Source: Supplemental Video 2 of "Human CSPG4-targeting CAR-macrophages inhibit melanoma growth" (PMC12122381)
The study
The authors engineer primary human blood monocyte-derived macrophages to carry a chimeric antigen receptor (CAR-Ms) against CSPG4, a surface proteoglycan found on melanoma cells, and test what these macrophages do to melanoma cells in culture and in mice.

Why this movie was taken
It is part of the basic description of CAR-Ms meeting target cells in flat (2D) coculture. CAR-Ms carry the 763.74 anti-CSPG4 binding fragment joined to an FcRγ signalling domain; GFP (green) marks transduced macrophages. A375 human metastatic melanoma cells express the membrane marker Lck-mScarlet (magenta). Green and magenta overlap appears white. One panel, live timelapse, maximum intensity projection, one image every 10 min for 18 h according to the legend (the file has about 90 distinct frames), played at 7 fps. Yellow arrows were added by the authors to point out particular CAR-Ms. A scale bar is drawn, but its length is not given; no clock is printed.

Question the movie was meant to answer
How do the CAR-Ms and melanoma cells behave towards each other over time, and is any melanoma material taken up by CAR-Ms, when and in what form?

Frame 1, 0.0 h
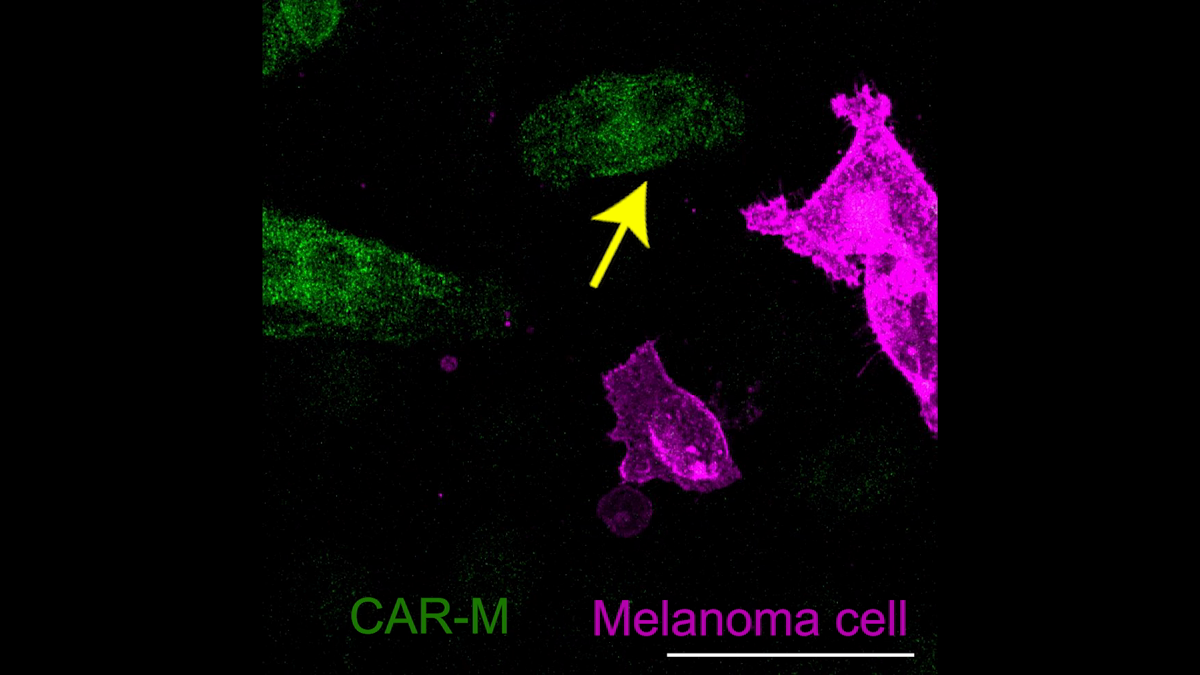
Macrophages that carry a CAR against CSPG4 are sharing a flat surface with A375 melanoma cells, and at the start the two populations are still apart. When the 763.74 fragment binds CSPG4, clustered FcRγ tails should be phosphorylated and recruit Syk, driving actin to push membrane around the target. From Fc-receptor work, this can end in whole-cell phagocytosis or in trogocytosis, the biting off of small pieces. Lck-mScarlet is anchored in melanoma membrane, so its appearance inside a GFP-positive cell would report transferred membrane, though a projection cannot alone separate internalised material from material lying above or below.

The arrowed CAR-M is broad and well spread, with a clear gap between it and the nearest melanoma cell, and shows no obvious mScarlet inside. A second CAR-M tapers into a thin extension, with a few small mScarlet particles at its tip that may be touching it or only nearby. Fainter GFP outlines are probably weakly expressing macrophages.

The large melanoma cells are adherent, with ruffled, spiky protrusions that suggest active actin. A smaller one is also spread, beside a dim membrane-bound sphere, perhaps a bleb or apoptotic body. Loose melanoma fragments therefore already exist, and later uptake need not come from a living cell.

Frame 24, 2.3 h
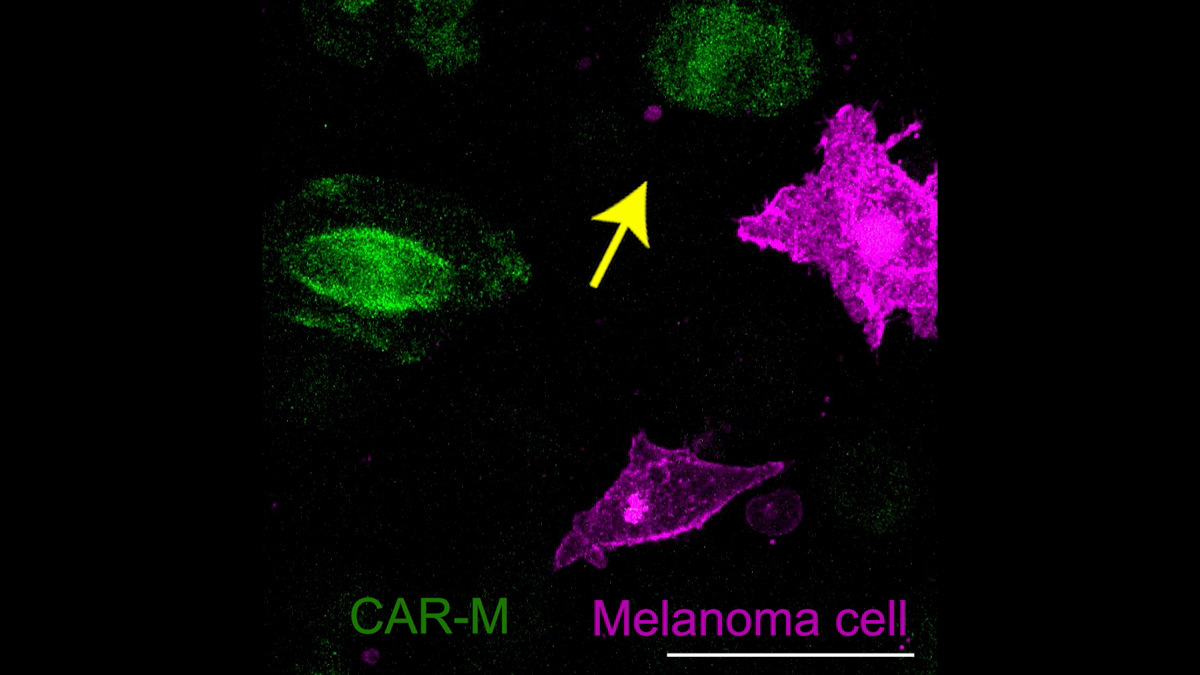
The CAR-Ms are searching rather than feeding: they crawl and change shape without visibly engaging a target. The arrowed cell stretches out, advances with a narrowing tail, then pulls that tail in and becomes compact by 2.3 h. This is a migration cycle of front protrusion and probably myosin-driven rear contraction. It ends near the large melanoma cell, but a gap remains, so the path could be random motility. Nothing moves before 1.2 h, because the opening image is held, so the crawling shown took about one and a half hours.

The neighbouring CAR-M spreads a thin margin around a bright, thick body. A small melanoma-derived vesicle, probably the same one throughout, overlaps it at 1.2 h, then lies free by 1.5 h and later behind the arrowed cell. Overlap here therefore was not stable capture.

Both remaining melanoma cells remodel their protrusions and look viable. The larger dim sphere now sits apart from the small one, favouring a detached body over an attached bleb.

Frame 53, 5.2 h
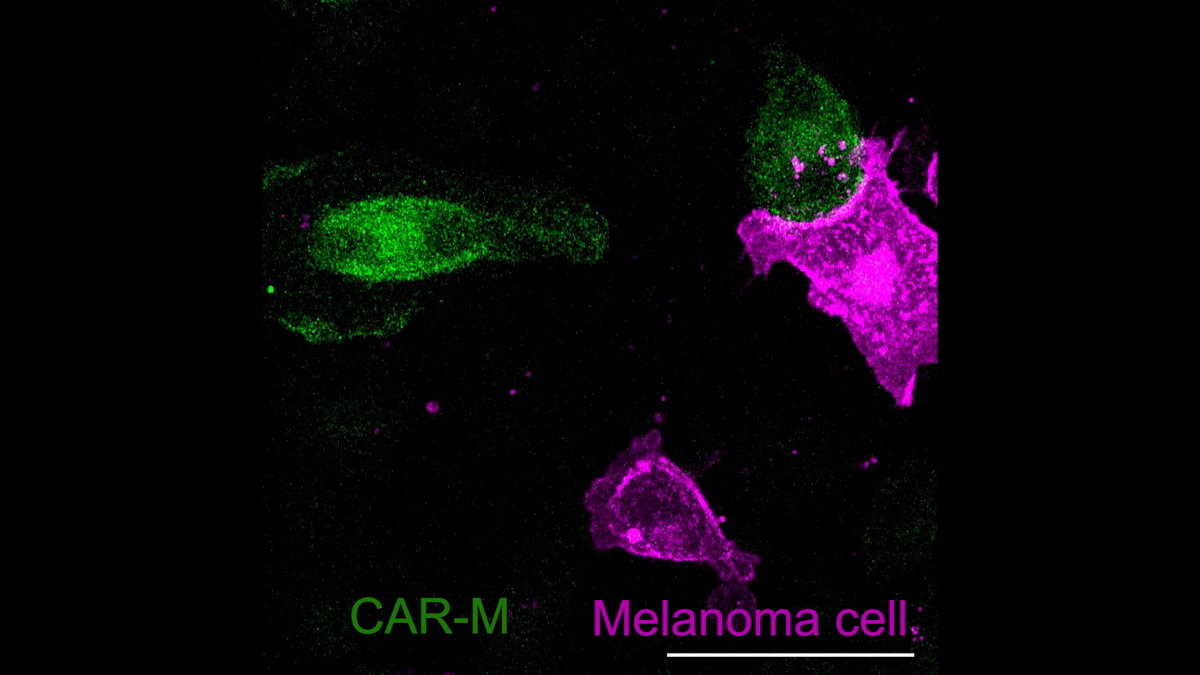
The arrowed CAR-M has engaged its target and starts taking up melanoma membrane in small pieces almost at once, most likely by trogocytosis. It first touches one protrusion of the large melanoma cell at 2.8 h. One image later, at 2.9 h, several round mScarlet puncta already lie within its outline behind a rim of GFP-mScarlet overlap, where there were none before contact. The touch widens into a broad interface by 3.3 h, and by 3.5-3.6 h some puncta sit deeper, away from it. Their prompt appearance beside the interface argues against scavenged debris, although no bite is seen pinching off.

CAR clustering on CSPG4 probably drives local FcRγ-Syk signalling and actin-based nibbling. In macrophages meeting antibody-coated B cells, puncta likewise appear near the contact within minutes of capture, and blocking actin nearly stops transfer [PMC3022012]. The image is held from 3.6 to 5.1 h, so 5.2 h is probably only the next image, and its similar, partly grouped puncta do not show that uptake slowed. The CAR-M indents its target without enclosing it, and the donor stays spread and intact, so this is not whole-cell phagocytosis.

The other bright CAR-M extends a protrusion but touches nothing. The smaller melanoma cell contracts without visible CAR-M contact, so its rounding cannot be credited to attack.

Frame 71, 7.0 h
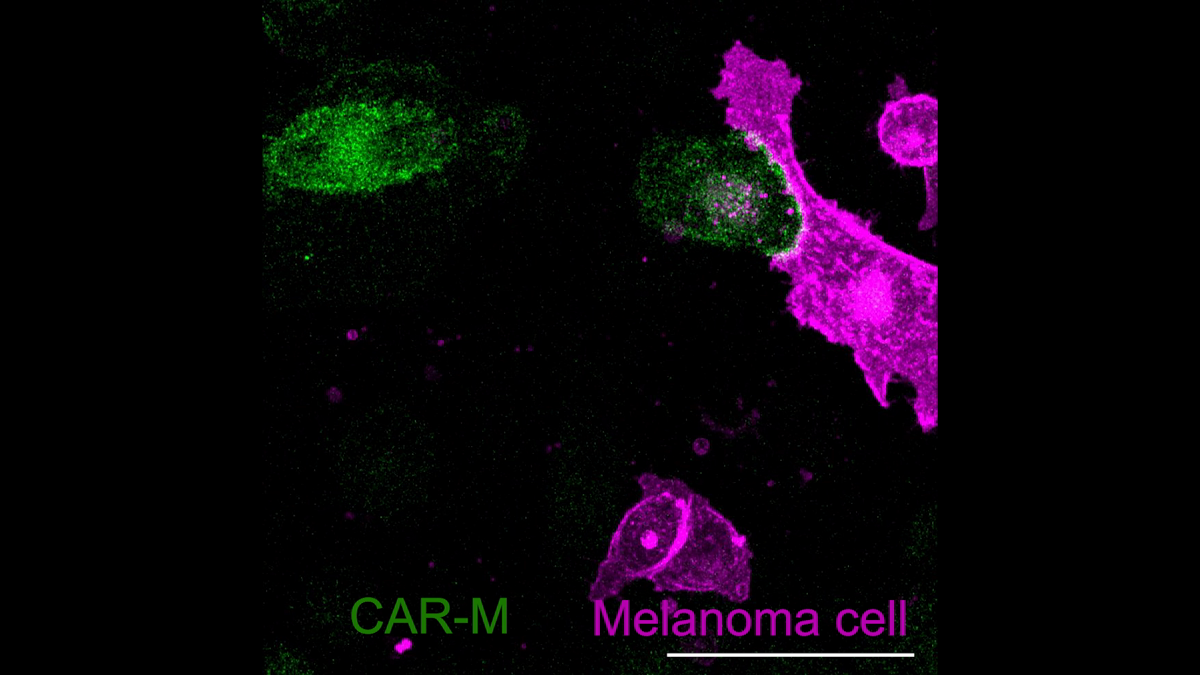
The CAR-M keeps hold of one living melanoma cell, keeps feeding and starts gathering what it has taken. Its coarse mScarlet puncta become more numerous by 6.0 h, then smaller and gathered centrally within a diffuse mScarlet haze by 6.7-7.0 h. The total mScarlet within its outline rises by about half between 5.2 and 7.0 h, so new material is arriving as well as being rearranged. This probably reflects continued bites plus sorting of earlier ones into endolysosomes near the nucleus, in vesicles too small to resolve.

The GFP-mScarlet overlap widens into a band from 5.8 to 6.7 h, as the two cells' thin margins probably overlie each other, then narrows to a curved rim. The target is not immobilised: it extends a broad lamella past the CAR-M, leaving a thinned waist at the contact.

The smaller melanoma cell re-spreads, rounds up on retraction fibres by 6.0-6.3 h, divides by 6.5 h, and its daughters flatten by 7.0 h. This rounding was mitosis, not killing.

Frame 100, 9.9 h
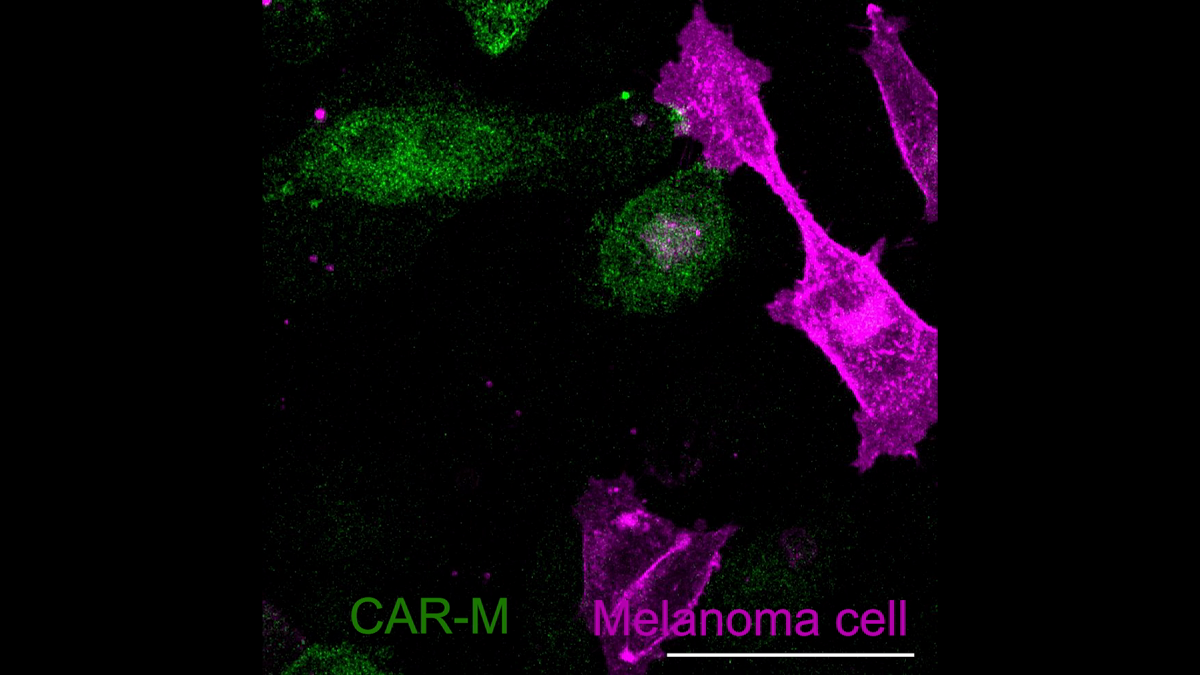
The first CAR-M loosens its hold on the living target and carries a stable load of melanoma membrane. Its long GFP-mScarlet rim, still lining the melanoma waist at 7.8 h, is shorter by 8.0-8.2 h and a small tip by 8.3 h. By 9.9 h the overlap rim is gone and the two cells barely touch, with fine mScarlet threads, probably retraction fibres, nearby. Coarse puncta dwindle while the central haze persists. The total mScarlet inside the CAR-M stays level after 7.0 h, which fits a pause in net uptake and packing into smaller vesicles; no loss by degradation is visible. The image is held from 8.3 to 9.8 h, so the 9.9 h view is probably just the next image.

The second bright CAR-M sends a thin lamella to the same target, brushing its far lobe by 8.3 h and making a compact overlap by 9.9 h. No clear uptake is visible; the vesicle near its tip was already loose debris.

The target survives. Its neck keeps thinning as the first CAR-M loosens, so the cell's own opposing traction probably stretches it. The mitotic daughters remain spread, and the rounded neighbour re-spreads by 7.5 h.

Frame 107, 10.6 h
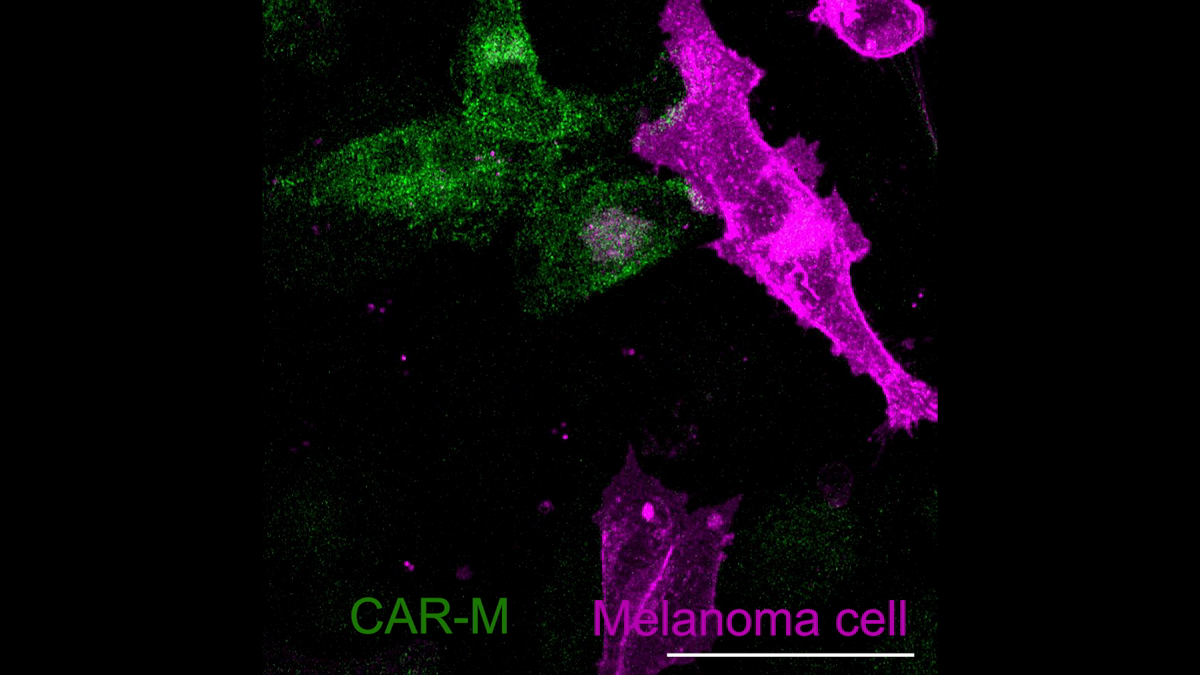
The target melanoma cell ends its stretch by hauling its body toward the CAR-Ms, and the first CAR-M regains its grip, its overlap rim back by 10.0 h, one image after it was lost. From 10.2 h the nucleus-containing body moves through the neck, which widens while the far lobe narrows into a tail. This looks like traction at one end and rear contraction, not a cell being severed or killed.

Both CAR-Ms form GFP-mScarlet rims along it; the first CAR-M's shrinks to a patch by 10.6 h. Its central mScarlet haze persists without a burst of coarse puncta, so renewed contact has not clearly restarted feeding. The second CAR-M has probably begun to feed. It held no mScarlet puncta at 9.9 h; faint ones lie just behind its contact at 10.2-10.3 h, and several are spread through its lamella and body by 10.5-10.6 h. They are fewer and smaller than the first CAR-M's, and drifting debris is a less likely source.

A third CAR-M crawls in and overlaps the second, bringing a faint mScarlet haze probably acquired elsewhere. Another melanoma cell rounds up on retraction fibres without visible CAR-M contact, so mitosis or tail retraction is likelier than attack.

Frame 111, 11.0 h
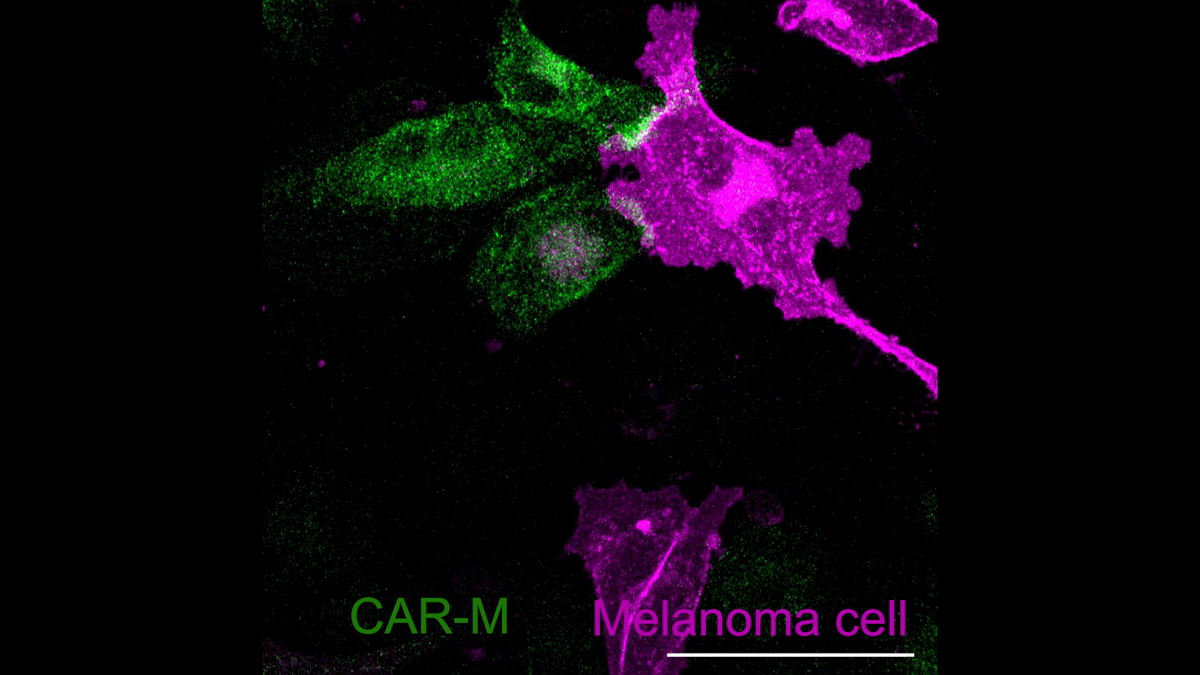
The melanoma cell has turned fully toward the CAR-Ms and meets them spread and alive, while a fresh CAR-M front builds on its edge. Its body broadens into a ruffled lamella and the far lobe is drawn into a thin, still-attached tail by 10.8 h, continuing rear contraction. Two dark ovals flank its bright perinuclear membrane pool, so it may be binucleate.

The third CAR-M swings a blunt protrusion toward it and takes over the upper contact, which the second CAR-M's thin lamella had held; this becomes a much brighter GFP-mScarlet rim by 11.0 h. CAR clustering is probably driving actin accumulation there; neither cup nor severed fragment is visible.

The first CAR-M keeps a curved contact as its body shifts back with the advancing target. Its central mScarlet haze persists without new coarse puncta. The second CAR-M still carries a line of small mScarlet puncta through its body, dimmer at 11.0 h. Staying within the cell from image to image favours bites over drifting debris. The rounded melanoma neighbour re-spreads with no division in view, so it too was not killed.

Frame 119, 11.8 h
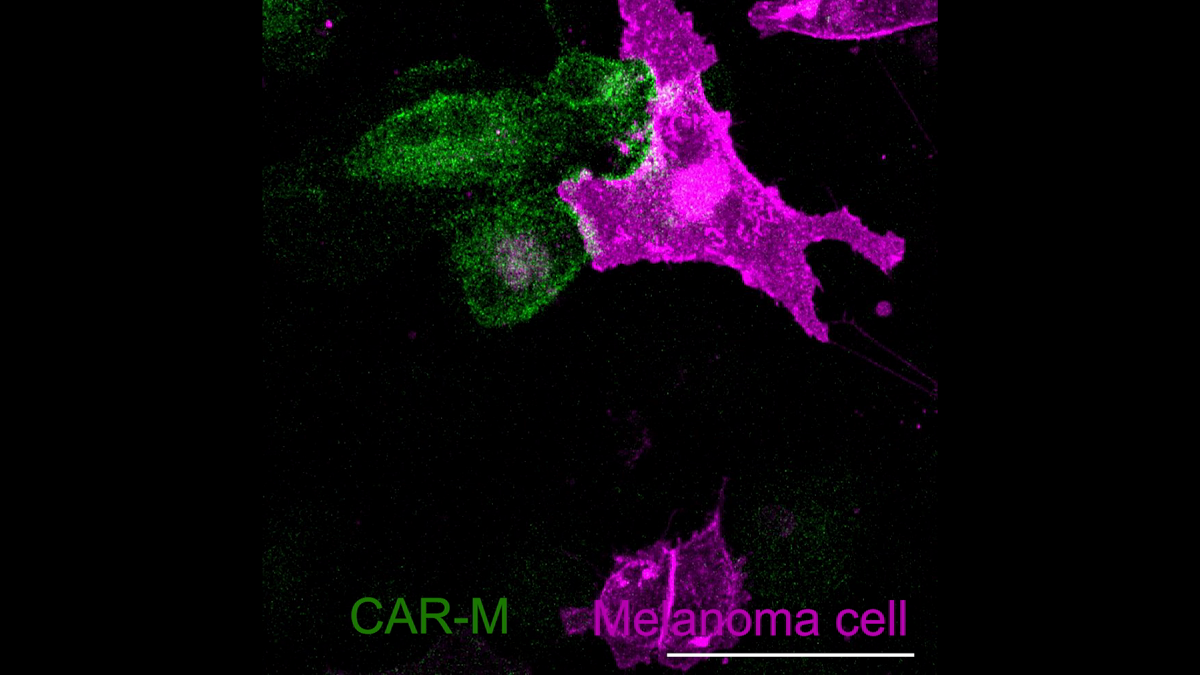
The third CAR-M now presses hard into the living melanoma cell and may be biting it. By 11.3 h its protrusion has rounded up and pushed a deep bay into the target, with a GFP-mScarlet rim along the contact and faint mScarlet pieces just behind it, where the target's own lamella lay at 11.0 h. By 11.5-11.8 h coarser pieces cluster inside the lobe, clear of the rim. CAR-FcRγ signalling is probably driving actin to push inward and tear off membrane. No piece is caught detaching, though, and target membrane folded over or left under the lobe would look similar. The CAR-M's faint central haze, farther from the contact, has not yet brightened.

GFP speckle spreads over the target's front by 11.8 h, probably a thin CAR-M sheet above or below it. The CAR-M does not enclose its target, so this is not whole-cell phagocytosis.

The target has withdrawn its tail by 11.3 h, leaving retraction fibres, then splits its rear into two extensions: it is still motile. The first CAR-M keeps its rim and central haze without fresh coarse puncta, and the second keeps its small puncta. The paired melanoma cells below contract from 11.7 h without clear CAR-M contact.

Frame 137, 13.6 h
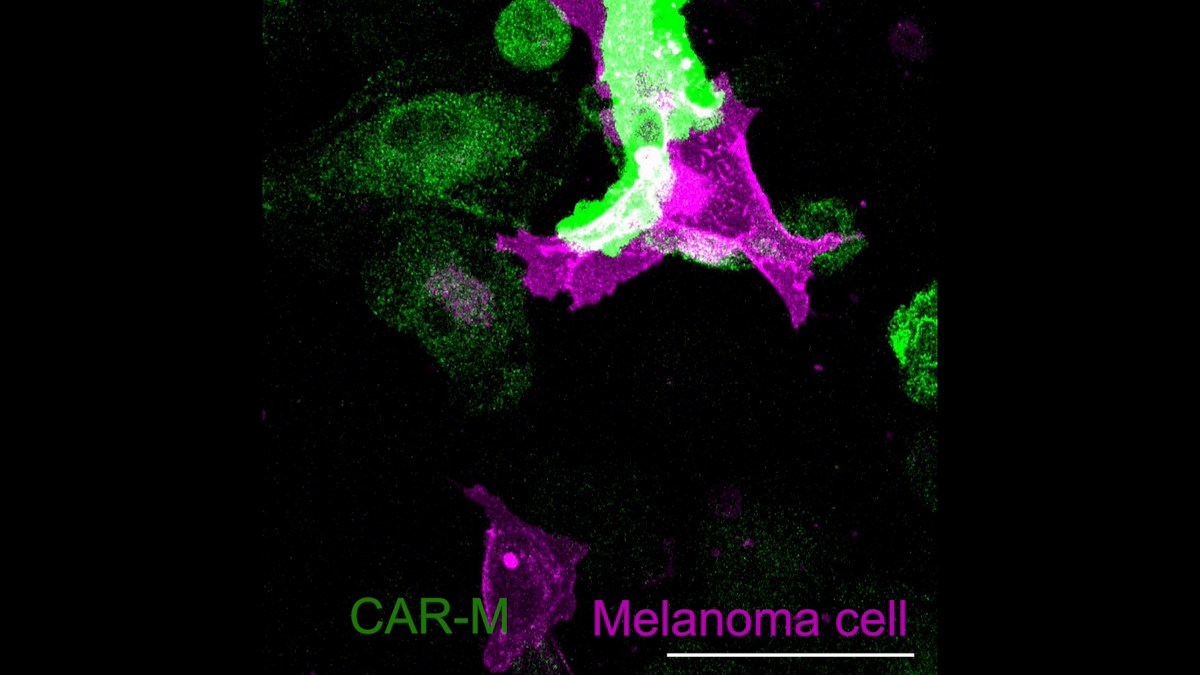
A strongly GFP-expressing CAR-M has now climbed onto the living melanoma cell and probably holds a large piece of melanoma material. It arrives along the target's upper arm by 12.6 h, reaches the perinuclear region by 13.0 h, then sweeps its front along the opposite extension by 13.6 h. CAR-CSPG4 adhesion probably guides this spreading. From 13.2 to 13.5 h the mScarlet signal alone shows a ring-rimmed vesicle, about twice as wide as the first CAR-M's largest puncta, with smaller bright bodies beside it. They lie outside the target's edge, within the CAR-M. The vesicle has filled in by 13.6 h. This looks like a large bite in an endosome or phagosome, though no detachment is seen. The target stays spread and is not engulfed.

The third CAR-M's pieces disappear under a ruffled target protrusion by 12.4 h, so their fate is lost. Its central haze, separate from the target, brightens about threefold by 12.2 h and becomes granular, favouring real uptake. The same cell is crossing the target: from 12.0 h its front emerges beyond the lower margin, joined to its body by a continuous GFP strand, and reaches the rear extensions by 13.6 h.

The first CAR-M's rim breaks into patches by 13.0 h, but the margins still touch; its haze is unchanged. The paired melanoma cells separate by migration, without visible CAR-M attack.

